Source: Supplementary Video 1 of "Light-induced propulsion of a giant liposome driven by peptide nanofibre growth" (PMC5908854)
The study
The authors make cell-free giant liposomes whose membrane is separated into two lipid domains, and attach a peptide-DNA conjugate selectively to one domain through biotin, streptavidin and DNA pairing. The conjugate has a light-cleavable link, designed so that UV releases a peptide able to assemble into nanofibres. The idea is borrowed from bacteria such as Listeria, which use actin polymerisation to move. The authors film and track liposomes with and without UV.

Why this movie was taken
It shows phase-separated liposomes carrying conjugate 2 (2-PS) in the UV experiment. There are no living cells. It is a single-panel optical microscope view in a thin sealed well. Recordings in this experiment last 60 min: 10 min dark, 10 min UV (365 nm), then 40 min dark. The corner label gives the light condition. Liposomes analysed were about 13-16 µm across. Red dots appear to be tracked positions, but the paper does not explain them. No clock is visible in the frames seen, and the scale bar length is not given in the text.

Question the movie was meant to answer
How do the positions of these liposomes behave over time before, during and after UV, and does UV make any difference?

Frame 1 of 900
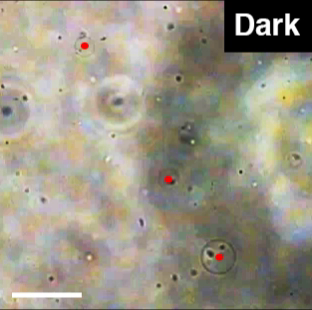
These giant liposomes are cell-free: each is a closed lipid membrane around water, with no motor or metabolism of its own. Their lipids have separated into two domains, and streptavidin and paired DNA tether the peptide-DNA conjugate to only one of them. The conjugate is meant to stay inert until 365 nm light cuts its link, freeing a peptide that can assemble into nanofibres. Listeria moves by polymerising actin at one pole. By analogy, fibres growing on one side of a liposome might push it, and the experiment asks whether UV changes how the liposomes move.

The system is now in its dark baseline, so the link should be intact and any displacement should come from Brownian motion, convection or drift in the well. Three liposomes carry tracking marks. The largest has a smooth, circular outline, as expected of a closed membrane, and encloses or overlies several small dark bodies, probably smaller vesicles or lipid aggregates. Other vesicles lie out of focus at different depths, and the many small untracked particles can later help separate bulk flow from self-propulsion. Neither the lipid domains nor the conjugate can be seen in this view, and a single frame cannot show movement.

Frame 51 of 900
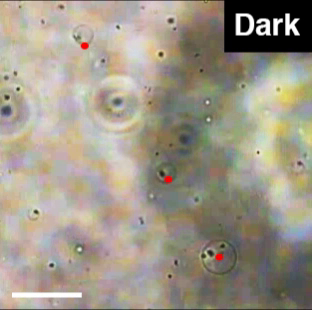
The liposomes are already moving while the conjugate should still be intact, so this is passive baseline motion. The red dots have not moved, so they record positions at set times and do not follow the liposomes. The uppermost marked liposome first slid sideways, then turned, and ends about half its diameter from its dot. It carries a granular dark cluster at its rim that travels with it, so the cluster is probably attached. The middle one moved a shorter way early on, then mostly lingered, and its membrane came into sharper focus, so it also shifted in depth. The largest only jitters around its start, as its size and perhaps drag from a nearby surface should slow its diffusion.

The small free particles scatter and tumble without a shared heading, which fits Brownian motion better than uniform flow. Two dark bodies keep their places under the largest liposome's round membrane, so they are probably attached small vesicles or lipid aggregates, while a third arrives from outside and reaches its rim. Any UV effect must exceed this dark wandering.

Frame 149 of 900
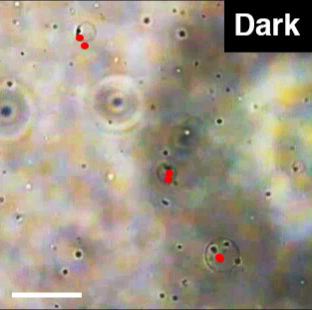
The liposomes still wander passively, and none keeps a heading. The uppermost one first slipped partly back toward its start, then turned away again on a different line, and its rim cluster, now a compact dark body, rides with it and swings along the rim. The middle one moved sideways by nearly half its diameter and came back, so it ends near where this interval began. The largest shifted only slightly, its membrane fading and then sharpening again, probably as it bobbed through the focal plane. Such reversals and independent paths fit Brownian motion, with perhaps weak convection, better than a shared drift.

A second dot now sits near each start, so the dots are probably periodic position samples, the new ones about 5 min in if the 60 min are evenly spread. On that scale the dark period is nearly over. The largest liposome's two attached bodies hold their arrangement, while a loose third body moves around its margin to the opposite rim without deforming the membrane.

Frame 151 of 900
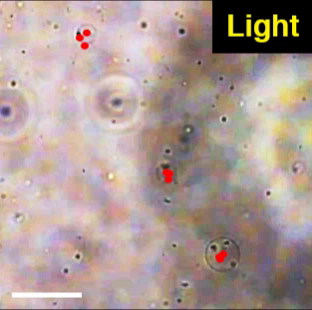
The UV has just been switched on, so 365 nm light should now be starting to cut the link and free peptide from the conjugate-bearing domain. The liposomes show no visible response yet: over these few seconds, all three marked ones stay nearly in place with their outlines round. That is expected, because cleaved peptide would probably have to build up before it could assemble into fibres, and neither step can be seen in this view.

The label changes one sixth of the way through the movie, the expected 10 min mark, and a third dot appears on each liposome, supporting my reading of samples about 5 min apart. The dots give the passive baseline: the uppermost liposome wandered furthest, the other two little.

Several free particles on one side shift together by about their own width while others go elsewhere, suggesting weak local flow on top of Brownian motion. Liposome movement under UV must therefore be judged against these neighbours.

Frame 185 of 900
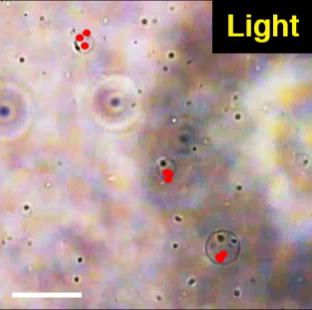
The liposomes are now a little over 2 min into UV, so cleaved peptide should be accumulating, but no abrupt change in movement is visible. The largest stayed put at first, then shifted about a fifth of its diameter and mostly settled there. Its jitter in the dark predicts about a ninth of a diameter in this time, so the step is long but within what diffusion sometimes gives. The middle one edged a similar way, while the uppermost wandered sideways, then moved about half its diameter the opposite way, back past its sampled positions. Opposed paths argue against one field-wide flow, though local flow remains possible.

In the dark, the two smaller liposomes jittered about as much as 14 µm spheres should in water, which falls in the analysed size range and would make the largest about 25 µm across.

Two dark bodies in the largest outline travel with it and swing around together by about 40°, suggesting they are attached to a slowly rotating membrane or slide along its fluid surface. The loose third body apparently drifted past the rim while the membrane stayed intact, so it was probably outside.

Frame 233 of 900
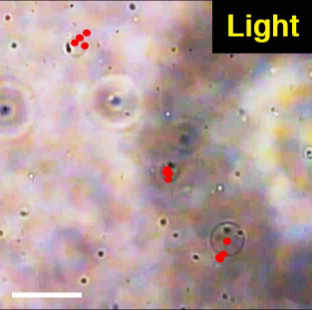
The largest liposome, now about 5.5 min into UV, makes its biggest move so far, further than its jitter in the dark predicts. It barely moved at first, then shifted on roughly its previous heading, ending over a quarter of its diameter away. Its fourth dot lies about 0.4 of a diameter from the third, roughly 10 µm if it is 25 µm across, where its dark jitter predicts about 4 µm in 5 min. One long step cannot show fibre propulsion, because the baseline rests on only ten quiet minutes and chance or local flow could add to it, but continued travel along this line would be harder to dismiss.

The uppermost liposome moves sideways by nearly half its diameter with its dark rim body still attached, while the middle one wanders and ends near its samples. Their differing paths, and two nearly stationary out-of-focus vesicles, argue against uniform flow. The largest liposome's two dark bodies travel with it and keep their arrangement, supporting attachment, although the earlier rotation has not continued. Its membrane remains round; no fibres or trailing structure are visible, though thin fibres would be hard to see here.

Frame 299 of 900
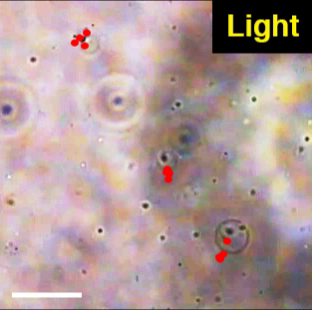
The UV phase is about to end, nearly 10 min in, and the largest liposome has not kept up its run. It first edged along roughly its old heading, then turned sideways, and ends only about a sixth of its diameter away, just what its dark jitter predicts for this time. A sustained one-sided push should carry it further.

The smaller liposomes moved more: the middle one gradually by about 0.6 of its diameter, the uppermost by about 0.7, mainly later and in a different direction. At about 14 µm across these are 9 and 10 µm, against roughly 6.5 µm from their own dark jitter, which is within the spread of Brownian steps. The dark bodies at the rims of both smaller liposomes swung around, and the largest's attached pair tilted by about 20°, so all three probably rotate. Rotation gradually randomises the heading of a self-propelled particle (PMC6956199), but so small a tilt would hardly explain the largest one's turn. Membranes stay round and no fibres are visible, so whether peptide assembled remains unknown.

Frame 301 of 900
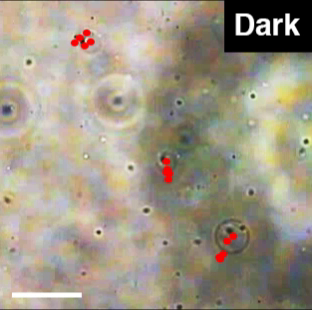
The UV has just been switched off, so no new peptide should be cleaved, but peptide already freed could remain and keep assembling. This dark phase is therefore not a return to the starting chemistry. Over these few seconds the marked liposomes stay almost still and keep their outlines, while free particles step in different directions; the overall tint change is an illumination effect.

A fifth dot now allows a rough comparison of the two 10-min phases. The largest liposome travelled about 0.6 of its diameter under UV, roughly 15 µm if it is 25 µm across, against about 3 µm in the dark; its dark jitter predicts only about 6 µm. The middle one moved about 8 µm and the uppermost, despite two long opposed steps, about 7 µm, both close to or below the 9 to 10 µm their jitter predicts. Free particles across the field show no net drift during UV and jitter no more than before, so field-wide flow or marked warming is unlikely. Weak fibre pushing, flow near the largest liposome or chance could still explain one mover out of three.

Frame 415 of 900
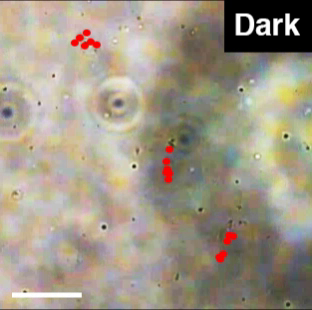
The liposomes keep wandering after UV, with no abrupt stop or acceleration. Peptide already freed could still be assembling. The middle liposome continues on its late-UV heading, its sixth sample about two-thirds of a diameter beyond the fifth: about 9 µm in 5 min if it is 14 µm across, a little above the 7 µm its dark jitter predicts. Two aligned steps could reflect chance, local flow or a weak push. The uppermost drifts slightly beyond its earlier range, while the largest's new dot lies only about an eighth of its diameter from the last, so its UV travel has not continued.

The largest liposome's membrane fades within a few minutes until it can no longer be seen, but its two attached dark bodies persist as a pair, shifting only a little, so rupture is not shown. The middle outline fades too and the rings of a stationary vesicle change, suggesting a shift in focus; lost contrast from lumen leakage remains possible. From here, the bodies are the better guide to the largest liposome's position.

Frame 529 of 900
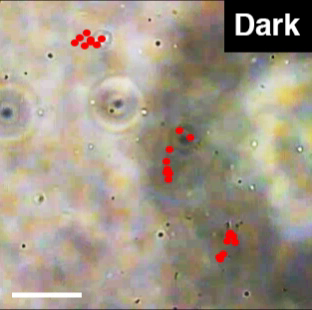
The liposomes are now about 15 min past UV and still intact. The largest liposome's smooth, round membrane reappears around its attached dark bodies and then fades again. That strengthens the focus explanation: the vesicle probably bobs through the focal plane, and neither rupture nor loss of lumen contents is needed.

The middle liposome first extends its earlier line with its longest 5-min step so far, a little over one diameter or about 15 µm, twice what its dark jitter predicts. Three roughly aligned steps have carried it about two diameters, near 29 µm, in 15 min, where jitter predicts about 12 µm, and free particles across the field show no net drift that could have carried it. A push from leftover peptide is therefore possible, though unproven for one liposome chosen after the fact. It then turns sharply and goes about two-thirds of a diameter. Its outline overlaps a stationary, out-of-focus vesicle, probably at another depth, without capture or fusion being shown.

The largest moves slightly and partly returns, while the uppermost edges just past its earlier range, so any push acts on one liposome at a time.

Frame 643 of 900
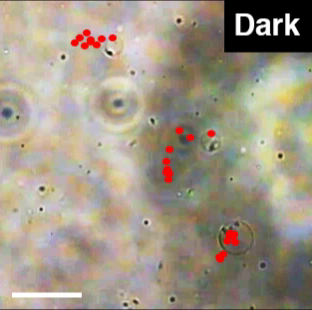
The liposomes are now about 23 min past UV, with intact membranes. The largest one's round membrane returns to sharp view around its attached bodies and stays there, which argues firmly against rupture. Its pair of bodies swings by about 40° in the first few minutes and then partly back, so it can still rotate, or the bodies slide along the membrane. The middle liposome emerges whole from the stationary vesicle it overlapped, so they had not fused.

The middle liposome makes most of its sampled step early, gliding about 9 µm in under 2.5 min, about twice what its dark jitter predicts, and then lingers; the whole 5-min step is about 15 µm against 7 µm predicted. The uppermost extends its outward drift by about 9 µm, close to its prediction. Both later turn the same way, by roughly half a diameter, while the largest barely moves. Shared headings hint at weak local flow, though chance could produce them.

The dark body that the uppermost liposome has carried at its rim since the dark period stands out clearly again. It swings along the rim by about 50° and partly back, as an attached body should on a rotating vesicle.

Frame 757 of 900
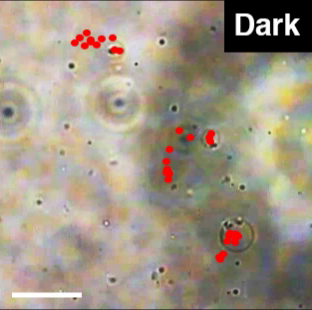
The liposomes are now about 30 min past UV and mostly linger, with no sign of a continuing push. Over the latest 5-min sampling step each marked one moved only about 2 to 3.5 µm, roughly half of the 7 µm (smaller two) or 4 µm (largest) that their dark jitter predicts. The uppermost first continued its turn, then slipped partly back; the middle one shifted sideways and returned. The common heading that hinted at local flow has therefore not lasted, and chance becomes more likely.

Small free particles still rearrange as widely as they did before UV, which argues against the whole well having gelled with peptide fibres. Fibres slowing only the liposomes cannot be excluded, but drag near a surface or chance would do the same, and the largest and middle ones were also quiet before UV.

The dark body on the uppermost liposome swings by well over an eighth of a turn around the rim while staying with it, which fits attachment and rotation. The largest keeps its round membrane and attached bodies.

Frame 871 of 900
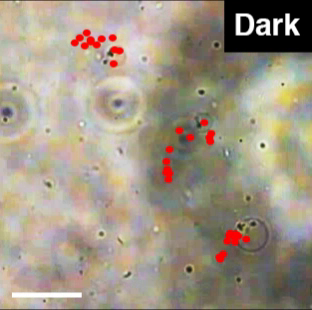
The lull has ended: about 38 min after UV, all three liposomes move again. The middle one covers about a whole diameter between samples, 14 µm along a new line where its dark jitter predicts 7 µm, then lingers. The uppermost goes about 10 µm toward the stationary out-of-focus vesicle, then slips partly back, which diffusion can explain. The largest shifts stepwise by nearly half its diameter, about 11 µm in under 8 min, about twice its prediction.

Their headings diverge, so uniform flow is unlikely, and renewed movement weakens the idea that fibres were holding them back. The largest liposome now moves about as far, long after the light went off, as in its longest 5-min step under UV. Either leftover peptide still acts, or such runs arise without it and the UV step is less convincing as propulsion.

A second dark body comes close beside the uppermost liposome's rim for about 2 min, then drifts away by about half a liposome diameter, so it was a passing particle and did not adhere. The rim body stays attached. The largest keeps its membrane and attached pair in nearly the same arrangement, showing little rotation.

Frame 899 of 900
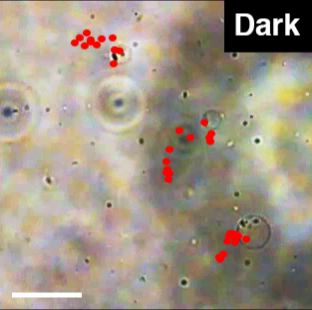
The recording ends with intact liposomes still wandering. In just under 2 min, the middle one edges about half its diameter outward, roughly 6 µm against the 4 µm its dark jitter predicts. The uppermost shifts slightly with its dark rim body still attached, while the largest moves about a tenth of its diameter with its attached pair unrotated. Nearby free particles take separate paths, so whole-well flow is not needed.

All three end beyond their dark-period samples, but those cover only 10 min and the rest 50. Across the hour the middle and largest liposomes travelled about 53 and 31 µm, each a little over twice what their dark jitter predicts, while the uppermost's 27 µm is close to its prediction. UV coincided with the largest one's first big displacement, and the middle one's long runs came after it, so a weak push remains possible. But without visible fibres, no-UV controls or more tracks, this movie alone cannot separate propulsion from local flow or an underestimated baseline.

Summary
Each giant liposome is a passive lipid shell with two membrane domains, one carrying the peptide-DNA conjugate. UV should free peptide that can assemble into fibres, and one-sided growth might push the liposome. Neither domains, cleavage nor fibres are visible here.

During 0-10 min (dark), all three marked liposomes wandered, the uppermost most and the largest least. Their jitter fits Brownian spheres of about 14 µm (the smaller two) and 25 µm (the largest), and serves as each one's own baseline. During UV (10-20 min), most sampled 5-min steps were longer than in the dark. The largest shifted about 0.6 of its diameter, 2.5 times its baseline prediction, then turned; the uppermost doubled back and the middle one moved as predicted. After UV, the middle liposome ran roughly straight until about 30 min, turned sharply, glided again at 34-38 min, and later lingered. Movement waned around 43-50 min and resumed by 58 min. Membranes that faded returned intact.

The µm values rest on that jitter, since the scale bar length is not given.

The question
This movie answers the question partly. It shows positions clustered before UV (frames 1-151), longer steps during UV without shared direction (151-301), and wider but turning paths afterwards (301-899). All three liposomes end outside their dark range, though after five times as long. The largest (during UV) and the middle one (mainly after it) exceed what their own dark jitter predicts, while the uppermost does not. The timing allows a UV effect, but movement neither began nor stopped sharply with the light, and the largest ran again almost 40 min after it.

Whether this is propulsion is unresolved. Free particles show no net drift and no extra jitter under UV, so field-wide flow or marked warming is unlikely, but local flow, chance or a baseline set too low by ten quiet minutes remain possible. Three tracks, unseen fibres and no no-UV liposomes in this movie cannot decide it.

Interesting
1. The largest and middle liposomes make their long runs at different times and in different directions, while free particles around them do not drift. One-sided fibres building up at different rates could do this; local flow or changing distance from a surface could too. Confidence is moderate that the runs exceed the baseline, low for the cause. Test: many tracks with and without UV and with a non-assembling peptide.

2. The largest liposome's attached pair swings by about 40° within a few minutes twice, during UV and again at about 37 min, yet stays on the same side. The uppermost's rim body, carried since the dark period, ranges over about a third of a turn. Larger size should slow rotation, which would help any push keep its heading, but bodies sliding on a fluid membrane could look the same. Confidence is moderate for the difference, low for its cause. Test: track rotation and domain orientation in 3D.

3. The middle liposome overlaps a stationary vesicle and emerges intact, so lasting adhesion or fusion did not occur. Different depths probably explain it; confidence is fairly high. Test: confocal stacks with membrane dye and lumen tracer.

